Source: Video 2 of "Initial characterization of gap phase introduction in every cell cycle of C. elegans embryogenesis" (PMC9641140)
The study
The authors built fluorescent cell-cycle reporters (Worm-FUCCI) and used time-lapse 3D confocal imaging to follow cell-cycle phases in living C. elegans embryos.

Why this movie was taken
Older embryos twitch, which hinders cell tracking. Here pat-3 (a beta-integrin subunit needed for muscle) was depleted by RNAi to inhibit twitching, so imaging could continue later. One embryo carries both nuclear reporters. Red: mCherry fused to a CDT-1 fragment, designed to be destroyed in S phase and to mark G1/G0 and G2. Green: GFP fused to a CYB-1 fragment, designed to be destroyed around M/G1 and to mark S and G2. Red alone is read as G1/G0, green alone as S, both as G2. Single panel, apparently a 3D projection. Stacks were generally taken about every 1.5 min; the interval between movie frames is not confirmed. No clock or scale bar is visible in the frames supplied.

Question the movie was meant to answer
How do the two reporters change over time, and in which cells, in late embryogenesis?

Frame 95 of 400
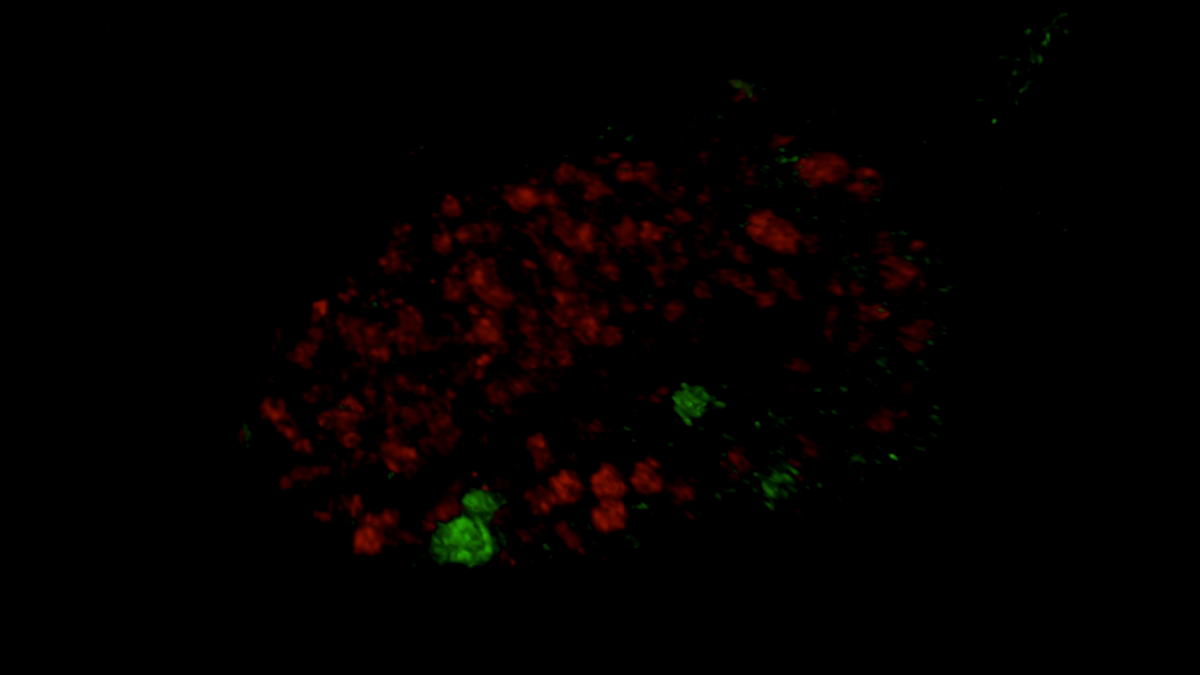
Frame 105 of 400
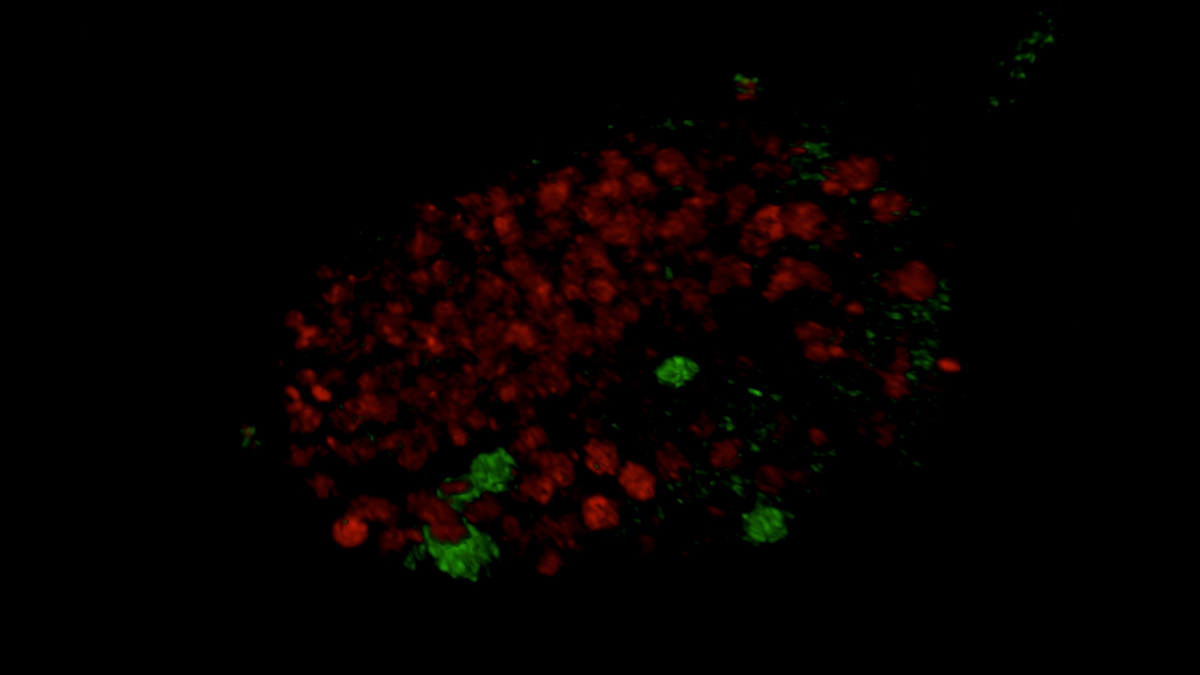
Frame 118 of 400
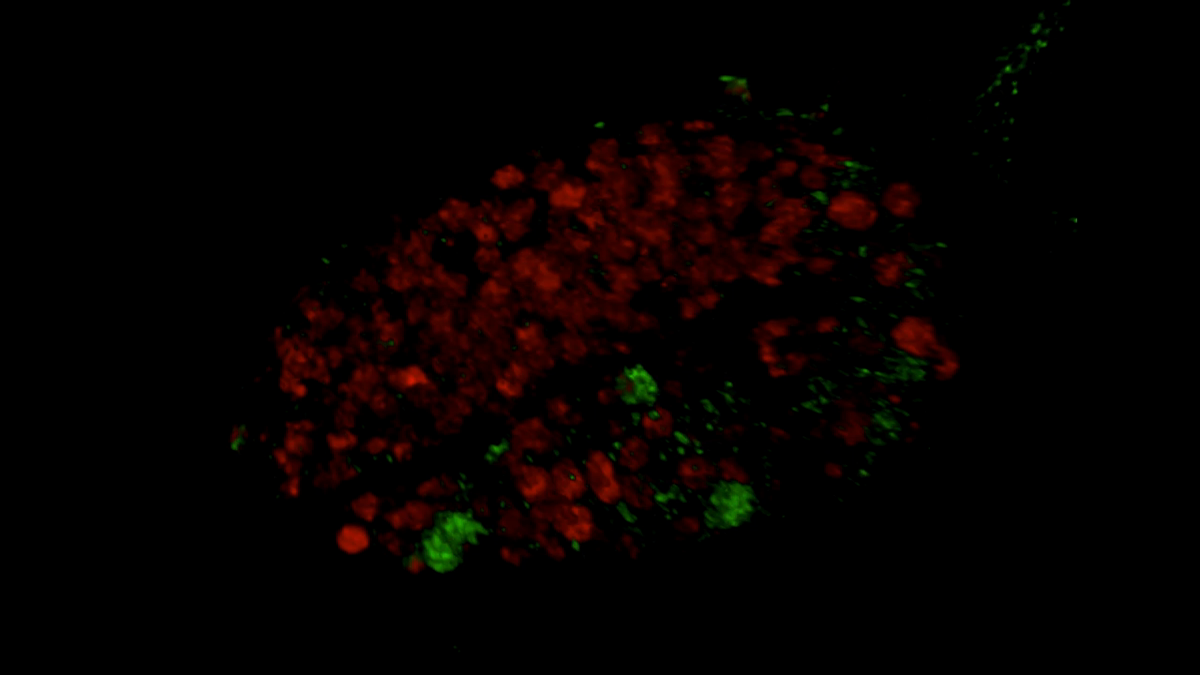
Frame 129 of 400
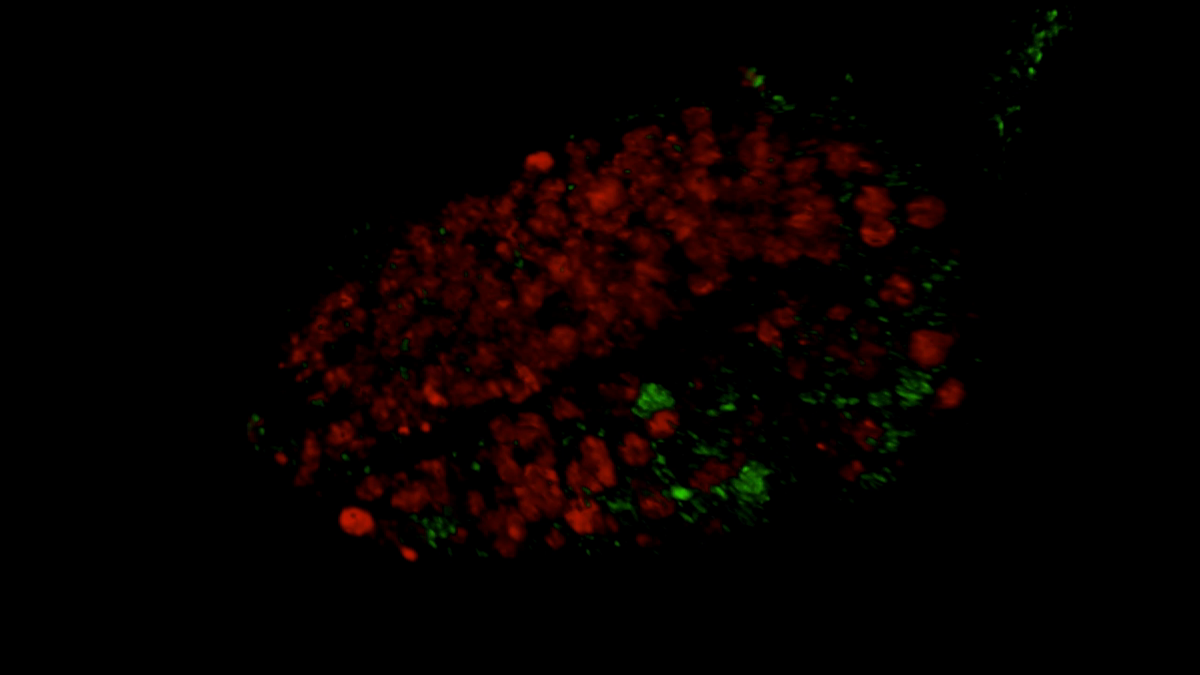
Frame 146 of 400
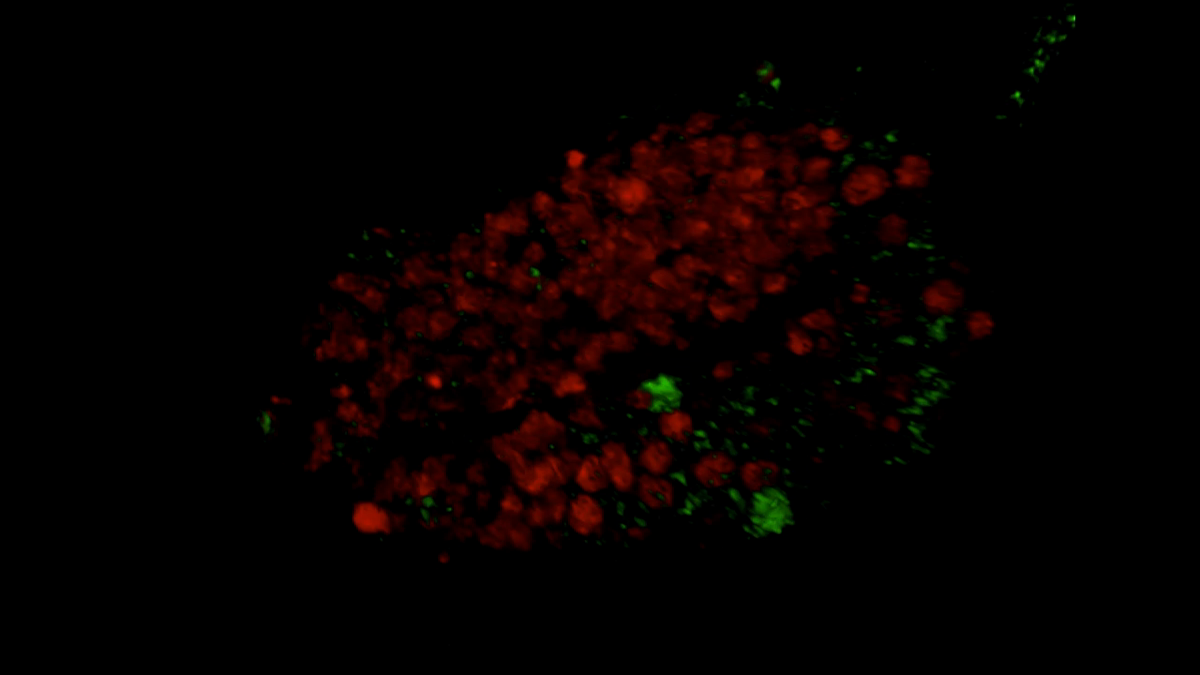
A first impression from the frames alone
Two widely separated trunk cells keep the CYB-1 reporter; possibly a primordial germ cell pair split by integrin loss. Seen: after the last tail cells clear, two large nuclei keep CYB-1 reporter without dividing, with several CDT-1 nuclei between them, about a fifth to a quarter of the embryo's length apart. Known: Z2 and Z3 rest in G2 and normally lie side by side near the gut. Inference: if these are Z2 and Z3, their spacing could mean that PAT-3 depletion disrupts gonad primordium assembly or cohesion. If not, another lineage holds cyclin-B-type reporter for a very long time. Missing CDT-1 reporter could reflect weak germline expression of that transgene.

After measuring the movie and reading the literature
Two late green cells are known skin precursors
The two well-separated cells that glow green to the end of the movie are not displaced germ cells but, according to the source paper's own tracing and labels, the left and right precursors of the V5 skin and Q nerve cells.

Limits first: no germline marker, DNA measure or lineage could be tested here, so cell identity rests on the authors' tracing plus my matching of one embryo to their figure.

Late in this pat-3(RNAi) embryo most nuclei carry only the red reporter, and two stay green. The first reader asked whether they are germ cells Z2 and Z3 pulled apart by integrin loss.

The observation holds for these two nuclei. Both are followed in 304 of 304 frames from 97 to 400, and exactly two nucleus-sized green objects are counted in 237 of the last 274; B dims late. Neither divides. Their spacing is a median 0.22-0.23 of the embryo's length, with red nuclei between them. 'Keep' is inexact: both sites are dim in frames 68-94 and bright by 99, although turning of the embryo contributes.

The germ-cell reading is not supported. Figure 4C shows the same arrangement mirrored, with these nuclei circled as V5QL and V5QR. One mirrored scaling places 10 of 10 labelled positions, across four time points, within 7-38 px; swapping left and right gives 57-152 px. The text says these were the only two cells still green in the late two-fold stage, and that they were traced back to lineaged stages. It also says Z2 and Z3 lose the green reporter after the 350-cell stage, probably through weak promoter activity; Figure 3A agrees, but those trees end before frame 97.

The spacing then needs no special cause. V5QL and V5QR are left and right partners, 11.0-12.6 um apart in projection; that this is their normal separation is inferred, since Video1 cannot be used to measure it. Long green is the paper's own result: G1, long S, then G2, with division about an hour before hatching.

In Video1 green nuclei are bright in 34 of 34 early frames, then dimmer and sometimes paired, then gone in the last 18. That is consistent with division, but cells were not tracked.

Measurements against my reading: the paper plots red returning in V5QL during G2, while here red never exceeds the green display colour (0.20-0.21). The test found no nucleus-sized co-labelled object anywhere, so it cannot detect co-labelling in this rendering and decides nothing.

What remains open is why two of two cells are undivided at frame 400. A pat-3 effect is possible; general arrest or imaging damage is equally plausible.

Verdict: a real observation, already identified and plotted in the source paper.

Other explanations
(1) Z2/Z3 split by integrin loss, about 1%. Against: the circles in Figure 4C; the text says CYB-1 is lost in Z2/Z3 after the 350-cell stage and CDT-1 is not seen, attributed to the his-72 promoter, and the right-most branch of the P3 tree in Figure 3A goes from green to dark. Limit: those lineage data stop near comma to 1.5-fold, before frame 97, so alone they do not exclude later expression. No germline marker is available. (2) Another somatic pair, about 2%: the tail pair ABpl(r)apappppa is separately arrowed and clears by about frame 126; coelomocyte precursors are described separately in Fig S8, whose plates I did not view. (3) Gut granule autofluorescence, under 1%: small streaks, unlike A and B, though they may contaminate B after frame 350. (4) Projection or tracking artefact, under 1%: 304 of 304 frames and the published panels.

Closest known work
PMC9641140 (opened; the source): same two nuclei, named and plotted; nothing essential is left as new. Left over: the pair is still undivided in frames after the last plotted time. PMC8294487 (opened): Z2/Z3 arrest in G2 and do not divide until L1 larvae feed; this supports the reader's premise about germ cells but concerns daf-18, not integrin or these nuclei. PMC8006237 (not opened, abstract only): Q neuroblasts are bilateral. One search on C. elegans gonad primordium and integrin returned mostly Drosophila work and no match.

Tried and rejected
Germ-cell identity: contradicted by the paper's labels. Red inside A in ring-like frames 126-190: red-dominated pixels fill about 7-10% of the box and are separate from green ones, so an overlying nucleus fits better, but this is not proven. Absence of CDT-1 in A and B: withdrawn as a conclusion, because the pixel test found no nucleus-sized co-labelled object anywhere and the paper reports red returning. Swapped L/R match: much worse. Video1 pair distance: not measurable. Germline branches in Figs S1/S2: unreadable at the size shown. Duplicate frames and saturation: not a factor.

